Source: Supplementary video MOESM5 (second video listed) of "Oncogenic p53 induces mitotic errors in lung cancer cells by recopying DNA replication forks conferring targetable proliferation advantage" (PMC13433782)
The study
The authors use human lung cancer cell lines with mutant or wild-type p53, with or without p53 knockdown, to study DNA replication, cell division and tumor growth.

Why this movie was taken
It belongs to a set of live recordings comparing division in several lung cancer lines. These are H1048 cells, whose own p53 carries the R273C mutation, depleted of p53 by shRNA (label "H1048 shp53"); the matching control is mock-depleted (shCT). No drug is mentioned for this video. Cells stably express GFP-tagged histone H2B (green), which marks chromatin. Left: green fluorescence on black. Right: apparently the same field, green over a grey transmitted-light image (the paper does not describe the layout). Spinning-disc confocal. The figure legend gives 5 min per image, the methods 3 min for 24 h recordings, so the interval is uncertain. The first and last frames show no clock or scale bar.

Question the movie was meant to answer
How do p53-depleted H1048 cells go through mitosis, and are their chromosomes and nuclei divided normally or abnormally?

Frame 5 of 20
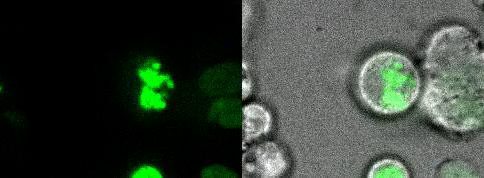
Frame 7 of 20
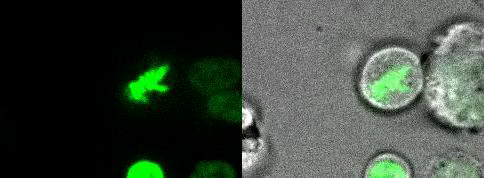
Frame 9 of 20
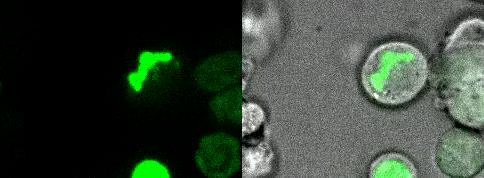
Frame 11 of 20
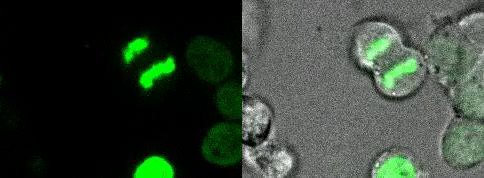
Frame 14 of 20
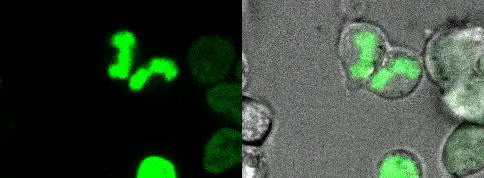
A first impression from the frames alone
Open chromatin ring with a detached clump and thin strands may be early anaphase with transient bridging chromatin. Seen: in frame 10 the H2B mass is open, with a small clump on the side away from the cluster, a larger Y-shaped mass on the cluster side, a dark gap between them and dim strands along one edge. In frame 11 the smaller and larger bars lie on roughly the same axis, in the same order. Inference: frame 10 may already be early anaphase seen obliquely. The strands would then be lagging or bridging chromatin that cleared within one interval. This matters because the notes call the division clean mainly from frames 11-12, after such material could have resolved. Alternatives are a ring-shaped metaphase plate seen tilted, a Y-shaped plate on a transient three-pole spindle, or anaphase starting with a clump still unaligned. Brief bridges that resolve are known in other cells, so this would be a hidden event rather than a new phenomenon.

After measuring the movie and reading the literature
Odd chromosome ring just before a clean split
In one frame of one p53-depleted lung cancer cell, just before its chromosomes visibly separate, they look like an open ring with a detached clump, but a single image slice cannot tell a tilted, still-undivided plate from the first moments of separation.

The tests that would settle this finding, z-planes, faster frames or a spindle marker, are not available in the file. What follows concerns one frame of one cell.

The figure described by the first reader is there. In frame 10 the histone signal of the dividing H1048 shp53 cell opens into an irregular ring: a small clump, a larger Y-like body, and a dark hole bordered by dimmer links. The clump holds 85 px and the body 503 px above threshold 180. The links are broad, not resolved threads. One frame later there are two bars with only 9% of peak signal anywhere across the gap.

Some evidence suggests early anaphase. Along the later division axis, chromatin is one peak in frames 7-9, weakly two in frame 10 and split in frame 11. The body sits almost exactly where the lower bar sits next. But the two-peak test fires more strongly in the frame 4 prometaphase, so it cannot date anaphase, and the cell has no furrow.

The best evidence the other way is a dim zone beside the sharp plate in frame 9. After registration, 72% of it is bright in frame 10, against 11% of non-dim pixels at equal distance from the plate; earlier frame pairs give 3-45%. The clump lies 99% over the frame 9 plate. Most of the ring thus lies where chromatin already was, as expected if a curved or tilted plate shifted relative to one optical section. Against this, the plate would have to tilt and return within two intervals, and chromatin of an early anaphase cell could also come into focus there. I give the undivided plate about 55%, early anaphase about 32%, of which true bridging or lagging chromatin about 10%, and a three-pole or incompletely aligned plate about 13%.

Of five other movies opened, one has a similar frame: H1048 shCT frame 15, which the authors arrow and which leads into an obvious bridge. In the shp53 cell a similar shape leads to clean separation. One H1975 shp53 cell and two H460 divisions lacked it. This is too few for any comparison.

The paper does not discuss the frame. Its Fig. 5A shp53 row appears to show another cell at 10 min steps, and Fig. 5E already plots defects in some H1048 shp53 cells. Rapid correction of lagging chromosomes in anaphase is documented (PMC8629432), and so are transient multipolar spindles. Even if real, the event would be of a known kind.

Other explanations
1. Early anaphase seen obliquely, about 32% in total. For: double peak along the later axis; lower body hardly moves from (156,74) to (156,72); minor share grows 0.21, 0.38, 0.48; plate-parallel cell elongation is lost. Against: the two-peak test is not specific, since prometaphase frame 4 gives a larger dip (0.31) on the same axis; parts very unequal; no furrow; clump lies on the frame 9 plate footprint. Within it, ordinary trailing arms or out-of-plane sister chromatin about 22%; true lagging or bridging chromatin that clears in one interval about 10%. Against the latter: no residue in frame 11 (9% of peak). The H460 early anaphase (24 px, gap 16%) is not a fair match because its sets are relatively further apart (0.71 against 0.44 of set length).
2. Three-pole (Y-shaped) plate or late unaligned clump, about 13%. For: Y outline; separate clump in frame 4. Against: single bar-like plates in frames 7-9, although frame 7 is forked; two-way split one frame later. H460 prometaphase shows Y and open shapes too. No spindle marker.
3. Noise, defocus or compression, under 3%: contrast far exceeds background.

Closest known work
Nearest: PMC8629432 (opened). Lattice light-sheet: most 'lazy' kinetochores are corrected rapidly in anaphase; 18% of control-treated cells had at least one, against 5-7% in earlier fixed-cell reports. Same idea (defects gone before late anaphase); differs in fast 3D kinetochore tracking and cell type. Left as new here: at most one unproven example in H1048 shp53.
PMC6687892 (opened): mild replication stress gives transient multipolar spindles and lagging DNA in RPE1; covers the Y-plate rival, with spindle markers.
PMC2719800 (opened): multipolar prometaphases become bipolar before anaphase, with lagging chromosomes, in colorectal cancer cells.
PMC12363921 (opened): preprint of the same study; passages read add nothing on this frame.
PMC5832872 (not opened; abstract): prometaphase rosette as a typical chromosome arrangement.

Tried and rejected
Two-peak test as proof of anaphase: prometaphase frame 4 and some off-axis views of frames 5-9 give equal or larger dips. Blur model to isolate strands: 116 px residual left of the hole in frame 10, but 413 px of haze in frame 9, so residual signal does not identify bridges. Cell elongation as a clock: 1.02 in frame 10, but also 1.02-1.04 in frames 5-6; ellipse fits in frames 11-12 failed on the divided cell and were not used. H460 gap as a standard: separation not matched. First haze control (28%) was not distance-matched and is replaced by a check (11%). A check whole-frame counts of bright pixels on core include another cell and were not used. Frames 6-7 also give a raised haze overlap (45%), so such changes are not unique to frames 9-10.

